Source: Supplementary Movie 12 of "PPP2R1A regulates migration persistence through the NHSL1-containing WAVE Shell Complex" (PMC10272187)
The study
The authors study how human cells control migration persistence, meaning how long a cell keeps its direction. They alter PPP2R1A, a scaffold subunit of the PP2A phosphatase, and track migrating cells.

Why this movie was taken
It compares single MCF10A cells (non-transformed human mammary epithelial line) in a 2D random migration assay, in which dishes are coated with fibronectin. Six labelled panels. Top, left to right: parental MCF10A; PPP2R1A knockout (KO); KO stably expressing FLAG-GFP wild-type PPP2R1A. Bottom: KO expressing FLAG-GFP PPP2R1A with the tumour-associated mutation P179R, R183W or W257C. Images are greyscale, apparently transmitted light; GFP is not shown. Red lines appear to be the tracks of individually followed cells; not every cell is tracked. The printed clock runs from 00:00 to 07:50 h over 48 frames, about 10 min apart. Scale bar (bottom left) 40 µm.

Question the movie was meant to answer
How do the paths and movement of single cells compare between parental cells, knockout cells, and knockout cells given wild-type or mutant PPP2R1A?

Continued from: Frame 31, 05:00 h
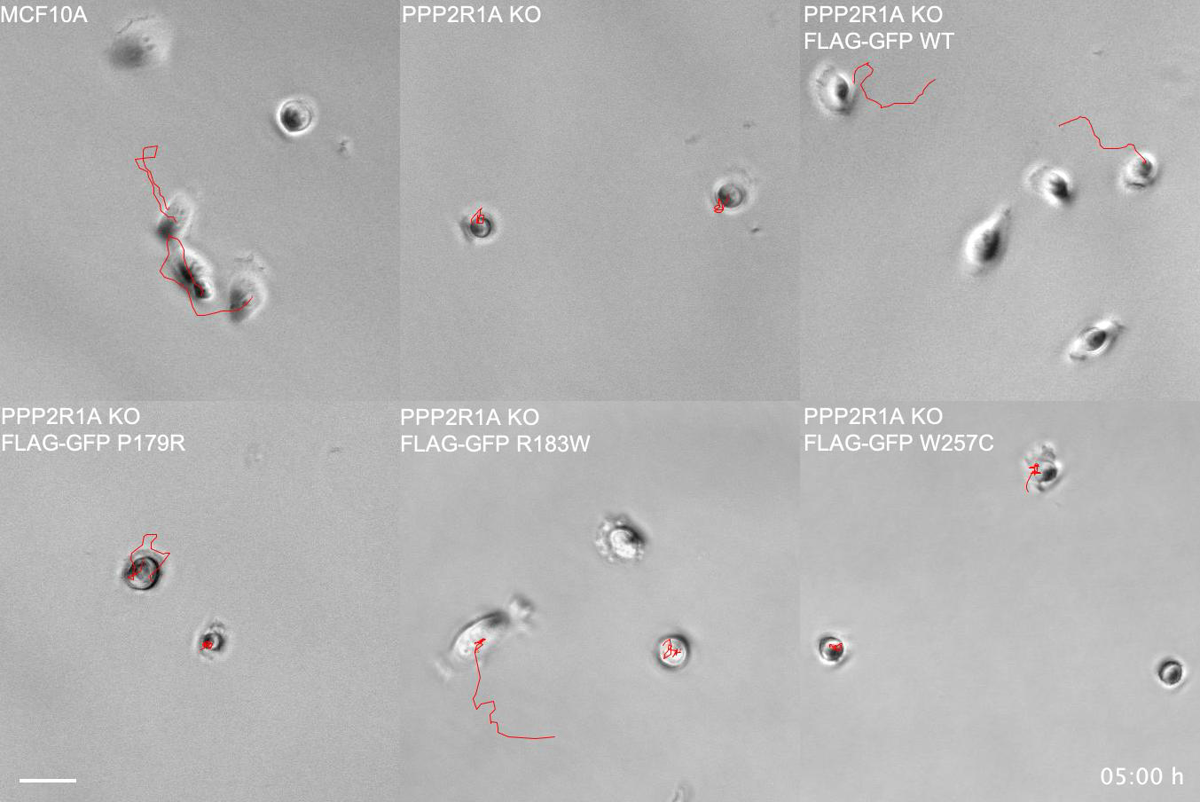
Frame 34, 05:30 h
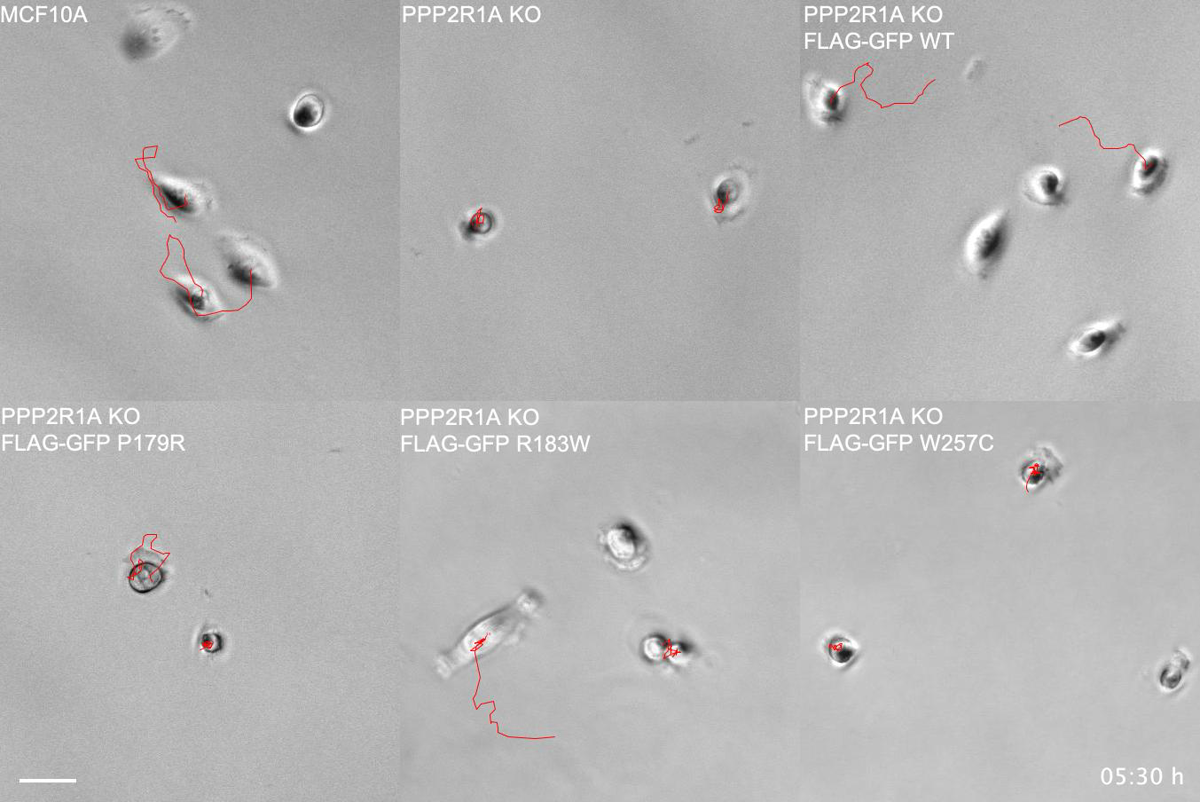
The parental cells separate after contact. The upper tracked cell and its untracked neighbour were nearly touching; the upper one turns back toward its existing lamella, about 15–20 µm, while the neighbour moves the opposite way. The lower tracked cell makes a roughly right-angle turn and advances about 20 µm behind its fan. Contact inhibition of locomotion could explain the parting, although the upper and lower cells' lamellae already faced these directions.

The rounded R183W cell probably divides: it is one sphere at 05:10, two adjoining bodies at 05:20, and they remain distinct at 05:30 as one begins protruding. Its rounding was thus probably mitotic, though cleavage could still regress.

The lower R183W cell's thinned pole widens again, so my reading that it was losing its tug-of-war was wrong; opposing traction persists and the body stays put. P179R's side protrusion collapses within 10 minutes. The round W257C cell elongates, by re-spreading or division. The tracked rescued cells advance only slightly, and both knockout cells still barely travel.

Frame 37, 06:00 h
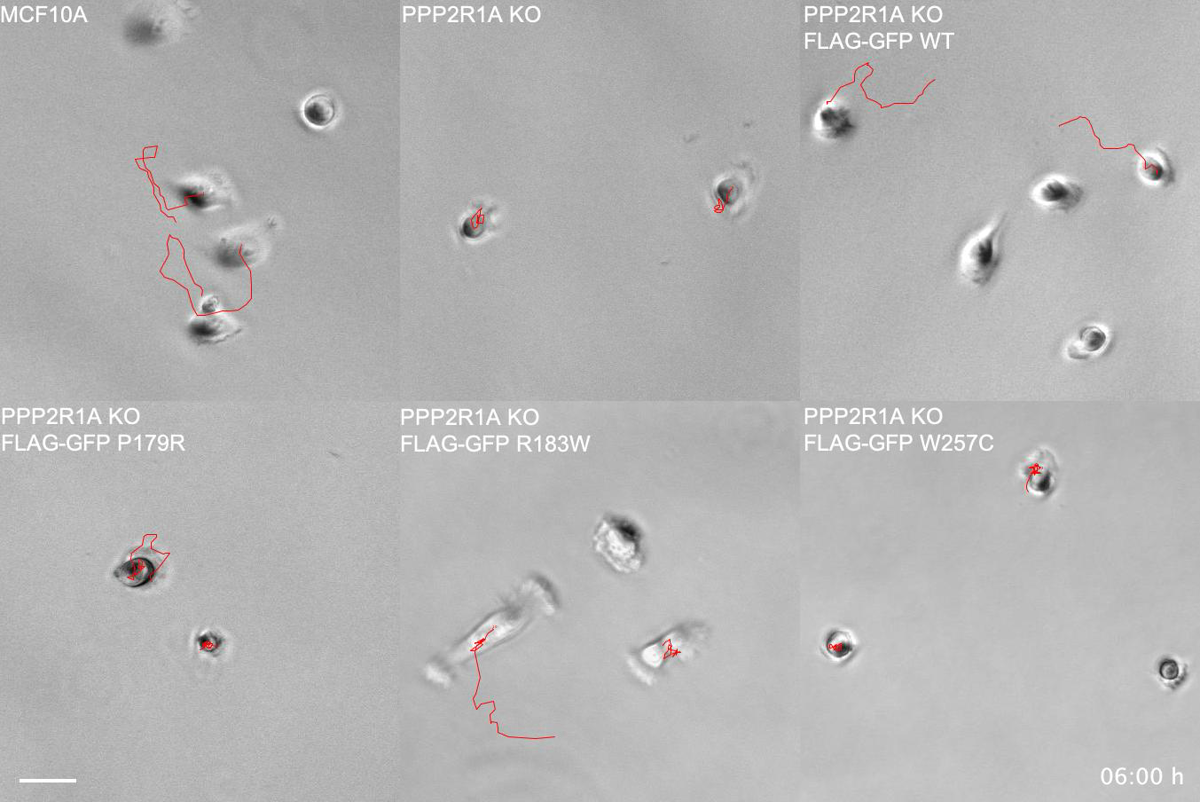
The parental cells keep breaking and rebuilding polarity around contact. The lower tracked cell moves about 15 µm toward the upper one, and at 05:50 a tapered tail from the upper cell appears to reach it. By 06:00 that tail has withdrawn, and both cells hold lamellae facing the same side, consistent with released adhesions and renewed protrusion. The untracked neighbour advances about 20 µm, and the small round body it has carried since 00:00 now sits at its rear, so this is attached cargo rather than a new daughter or shed fragment.

A knockout cell switches fronts: the lamella it had kept mostly on one side until 05:50 is gone by 06:00, replaced by one on the opposite side, yet the body barely travels. Its protrusion can thus relocate, as well as fail to pull.

The lower R183W cell stretches to roughly 115 µm as both poles broaden, so opposing traction still outweighs any commitment to one front. Its dividing neighbour re-spreads with lamellae at opposite ends, but the boundary between bodies has blurred, so separation remains unproven. The W257C cell that elongated is one round cell again, which argues against division. P179R's lamella swings sides within 10 minutes. A rescued spindle becomes a teardrop, its body advancing ahead of a tail.

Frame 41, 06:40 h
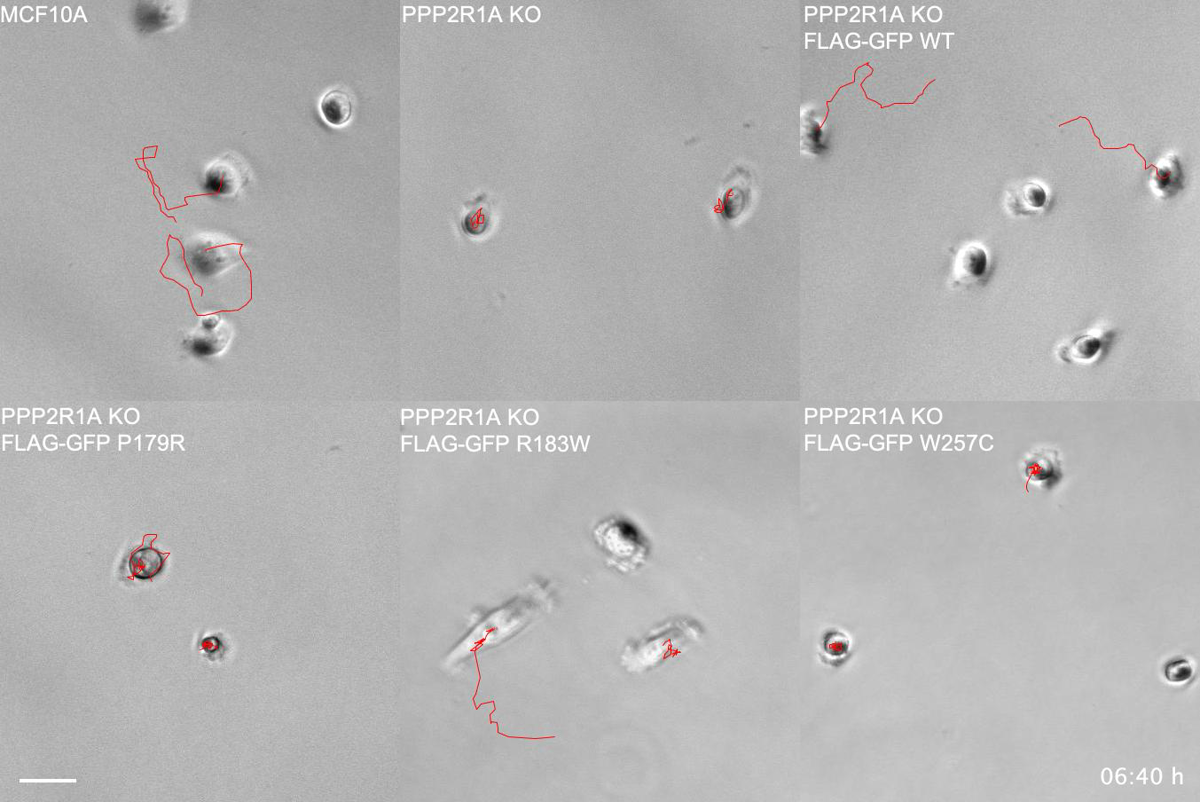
The lower parental cell reverses polarity. Ruffles appear on the side opposite its old lamella by 06:10, ten minutes before the upper tracked cell's pointed end reaches it at 06:20, by when the old lamella has shrunk to a point. By 06:30 the old front is a tapered tail, and the cell travels about 25 µm, nearly closing its loop, while the upper cell withdraws and moves off. Contact inhibition of locomotion may contribute, perhaps from the touch at 05:50, but this second touch cannot have started a front that was already forming.

Wild-type-rescued cells also make and break contact: a spindle stretches until it meets its neighbour, then recoils to a compact shape by 06:40, as if adhesion gave way under tension. The left tracked cell advances about 15–20 µm.

R183W's stalled cell thins at one pole without travelling. Its neighbour spreads as one elongated body, favouring failed cleavage, although overlap cannot be excluded. The larger P179R cell rounds up, and the knockout and W257C cells barely travel.

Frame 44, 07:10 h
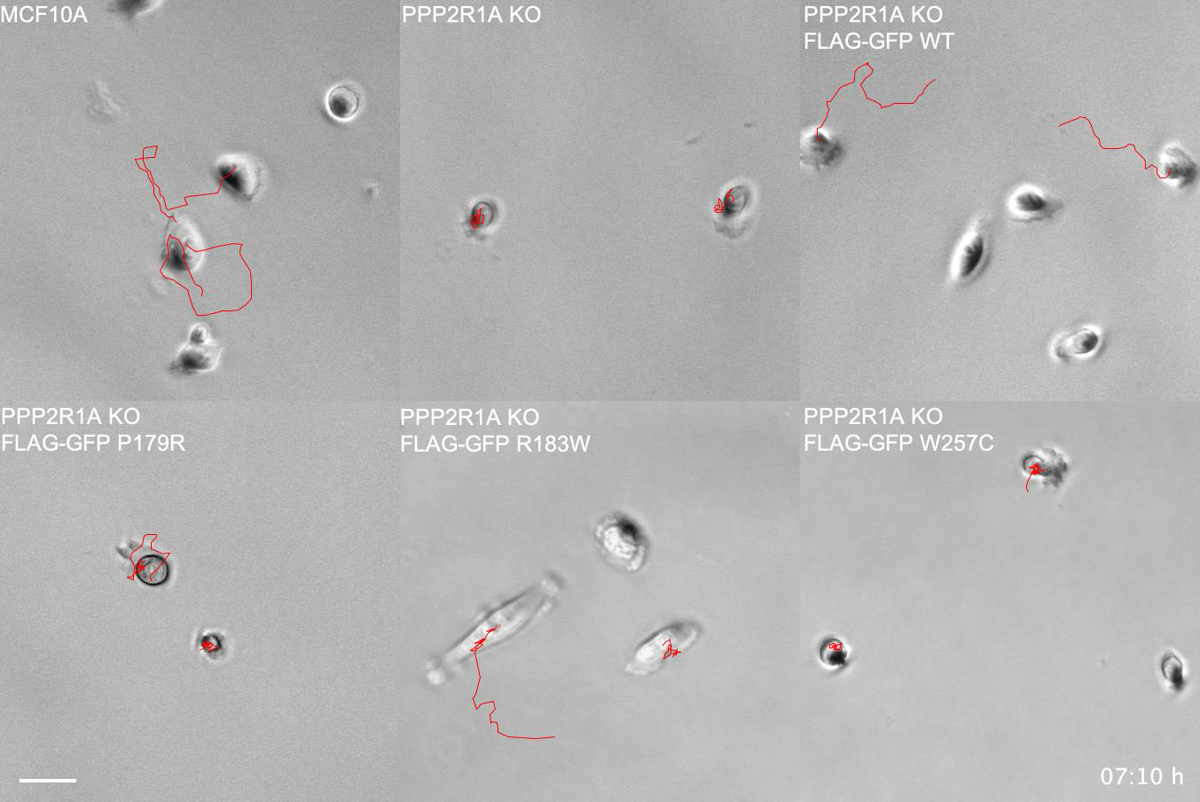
The lower parental cell sustains its new run: the tapered tail retracts by 06:50 and the body moves about 20 µm across its first track, as expected when rear adhesions release. The upper one advances about 10 µm behind a fan that stays on the same side.

Both knockout cells have moved their small lamellae to the opposite side of the body by 07:10 yet barely travel; in one, this returns protrusion to the side it had used until 05:50. My 03:40 idea that one had stable protrusion but weak traction therefore does not hold throughout; competing fronts probably contribute.

P179R's rounded body drifts one way, then swings back about 15 µm in 10 minutes, leaving a small process behind, probably through tension on uneven adhesions. R183W's stalled cell remains stretched over 100 µm, while its neighbour smooths into a single spindle, further favouring failed cleavage. The upper W257C cell enlarges a ragged lamella without moving its body into it.

Wild-type-rescued cells also repolarise: one untracked cell switches its protrusion to the opposite side, and another elongates.

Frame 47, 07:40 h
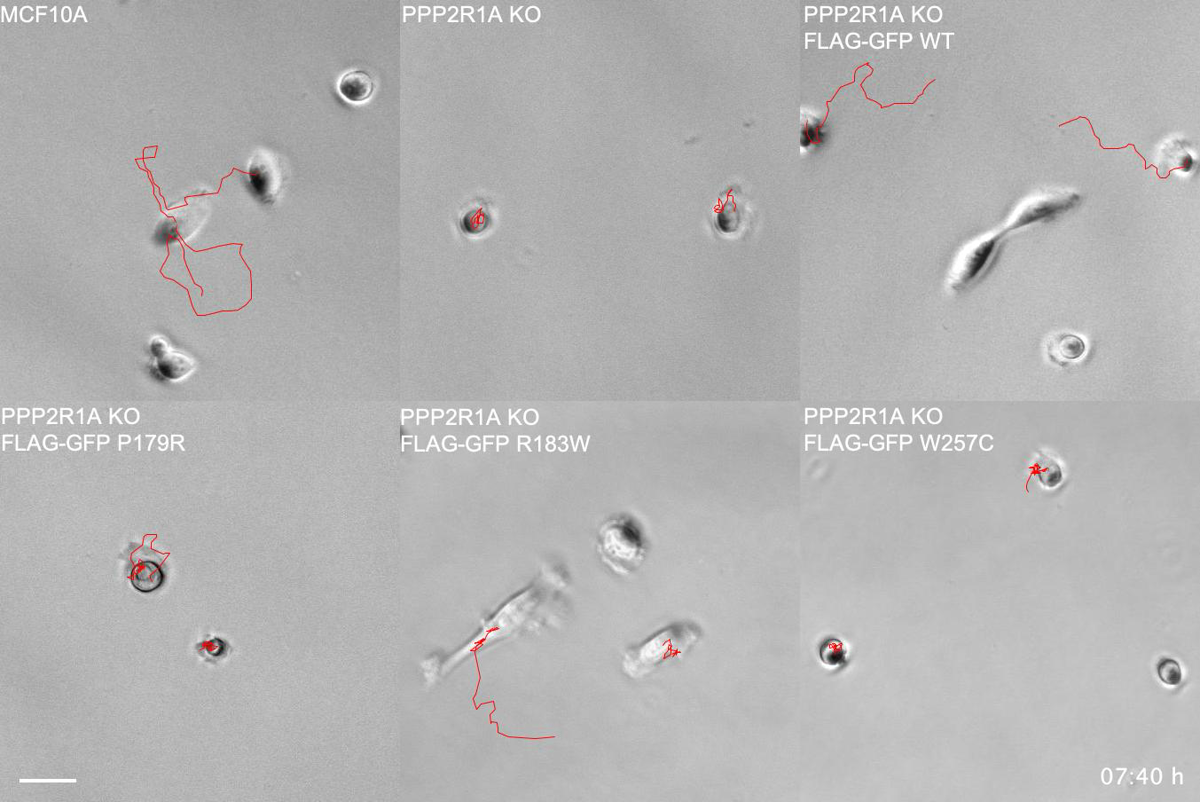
Two wild-type-rescued cells meet and then pull in opposite directions. They touch by 07:20 and lengthen away from each other until a narrow waist joins them across about 115 µm. The outward protrusion fits contact inhibition of locomotion, while the persistent neck suggests that cadherin adhesion, or overlapping ends, still resists separation. The left tracked rescued cell, now partly outside the view, turns back by roughly 10 µm, so rescued steering is not fixed either.

The parental cells keep their new fronts: the lower one draws its body about 20 µm along its heading, behind a broad lamella, and the upper one advances about 15 µm.

The upper W257C cell does use its ragged lamella, contrary to my 07:10 impression. Its body moves about 10 µm into it by 07:20, but protrusion reappears on another side by 07:40, so the step is not continued. P179R's lamella changes sides again as the body swings. R183W's stretched cell, now nearly 130 µm long, thins one pole to a stalk while the other becomes ragged, but earlier thinning did not end its stall. The knockout cells shift only locally.

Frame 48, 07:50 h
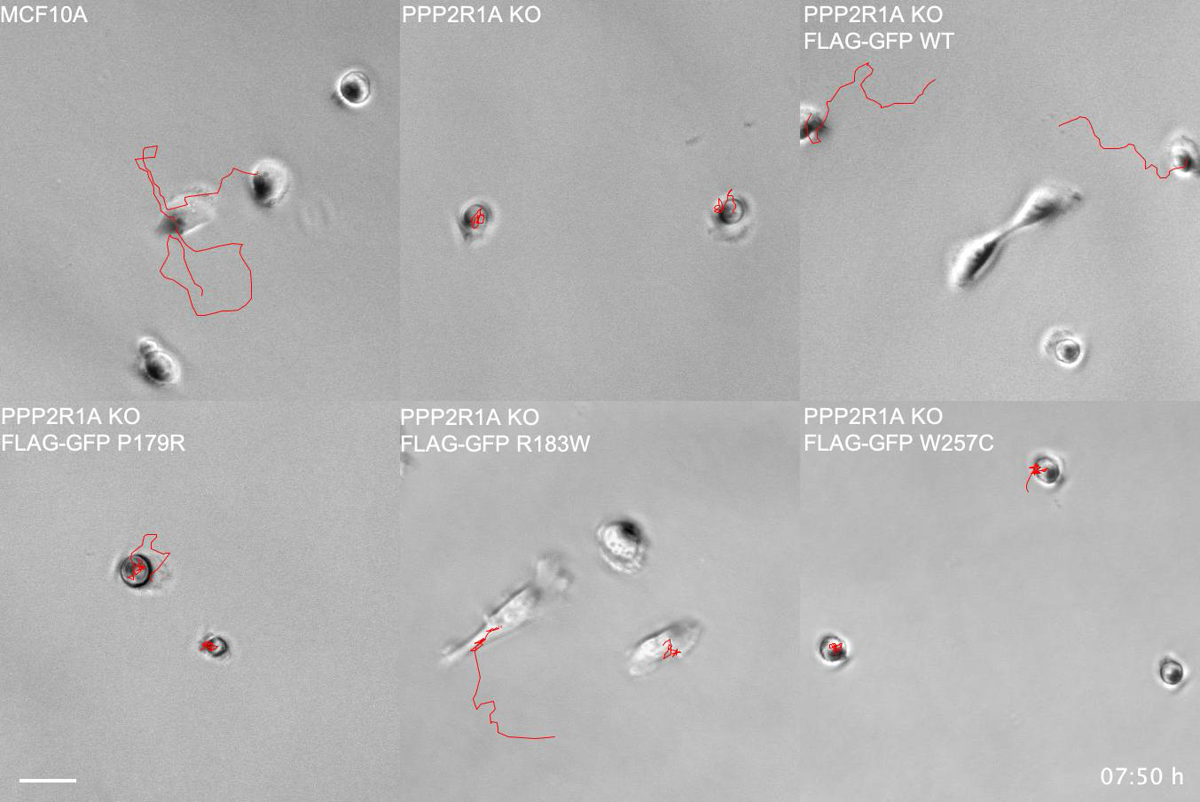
The last ten minutes repeat each panel's habit. P179R's body slides roughly 8 µm into its lamella, which disappears as a new one spreads on the opposite side, so each step fails to reinforce the front. R183W's stretched cell withdraws its thin pole by about 15 µm, losing the knob, while the ragged pole persists. Its tug-of-war may be breaking through rear adhesion release, but the body has barely followed. The upper W257C cell draws in the thin lamella it had just re-formed. The wild-type-rescued pair remains joined by a thin neck, and both tracked parental cells keep their fans.

Over nearly eight hours, parental and wild-type-rescued cells explored widely, though tracked parental paths looped and reversed. Knockout, P179R and W257C tracks stayed tightly knotted, for different reasons: P179R's body stepped about 8 µm every 10 minutes, as far as parental cells, but its steps cancelled, whereas knockout bodies hardly stepped at all. R183W ran for about three and a half hours, then stalled. This suggests that intact PPP2R1A helps one front stay dominant and pull the cell. The mutants alone cannot say which subunit partnership matters, and so few cells cannot isolate persistence.

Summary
Single epithelial cells move when branched actin pushes out a lamella, integrins grip fibronectin and myosin draws in the rear. They keep direction if protrusion is renewed at the same front. Parental cells alternated between runs and repolarisation: both tracked cells reversed at 02:20–02:50, then ran on new headings, and around contacts at 05:30–06:40 they turned, parted or reversed, though one new front formed before the touch. An untracked flattened parental cell kept roughly one heading for about 120 µm by 05:00, before leaving the view. The two tracked rescued cells wandered with gentler overall turning, despite one hook around 04:20.

Knockout cells kept making small lamellae, which later changed sides, but stayed nearly in place. The larger P179R cell repeatedly moved its lamella around the body, so its steps cancelled. Tracked W257C cells also barely travelled. The lower R183W cell ran in steps until about 03:40, then stalled between opposing poles and stretched. By 07:50 one pole had begun to withdraw. PPP2R1A probably helps signalling keep one front dominant, but these images show behaviour rather than phosphatase activity.

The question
The movie answers partly. At 07:50, tracked rescued cells have the most open paths, ending roughly 90 µm from their starts, where both reach the edge of view. Tracked parental paths are longer but loop, ending about 55–65 µm away. Knockout, P179R and W257C tracks remain compact knots. One R183W cell also ends about 85 µm from its start, while the other tracked one stays local, so that mutant is mixed.

Step size separates two ways of going nowhere. Per 10 minutes, the larger P179R body moves about 8 µm, against 6–7 µm for tracked parental and 3–5 µm for rescued cells. Yet over an hour P179R gains only about 11 µm, against 22–27 µm and 14–20 µm. Knockout cells step under 3 µm, close to measurement noise, so their direction cannot be judged. Wild-type scaffold therefore appears to restore travel, and the mutants mostly do not. In the authors' siRNA movie, control cells also loop and depleted cells are also compact, one knotted and one wandering over tens of µm. Only about two cells per panel are tracked, so persistence needs many tracks and direction autocorrelation.

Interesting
Two R183W cells round, appear as paired bodies (03:40 and 05:20), then become single masses. This could mean cleavage fails, perhaps because PP2A regulation of mitotic exit is disturbed. Confidence is low, since daughters may overlap. Nuclear and membrane markers would show binucleation, and its frequency could be compared across genotypes.

The lower R183W cell stretches to about 115–130 µm with lamellae at both poles, roughly doubling its spread area, whereas knockout cells stay compact. R183W still binds the catalytic subunit in other cells while P179R does not bind it well [PMC4895347], so this mutant may retain some function, or this cell may simply be unusual. Confidence is moderate for the shape and low for the cause. Traction-force imaging, adhesion markers and matched GFP levels would test it.

P179R cells fail to stabilise a front, while knockout cells also fail to convert protrusion into steps, so front choice and traction may be separate defects. An untracked parental cell stayed round yet travelled about 90 µm, so compactness alone need not prevent travel. Confidence is low with so few cells. Imaging Rac1 activity, WAVE and adhesions together could separate these, and steering Rac1 with light would show whether an imposed front restores travel.

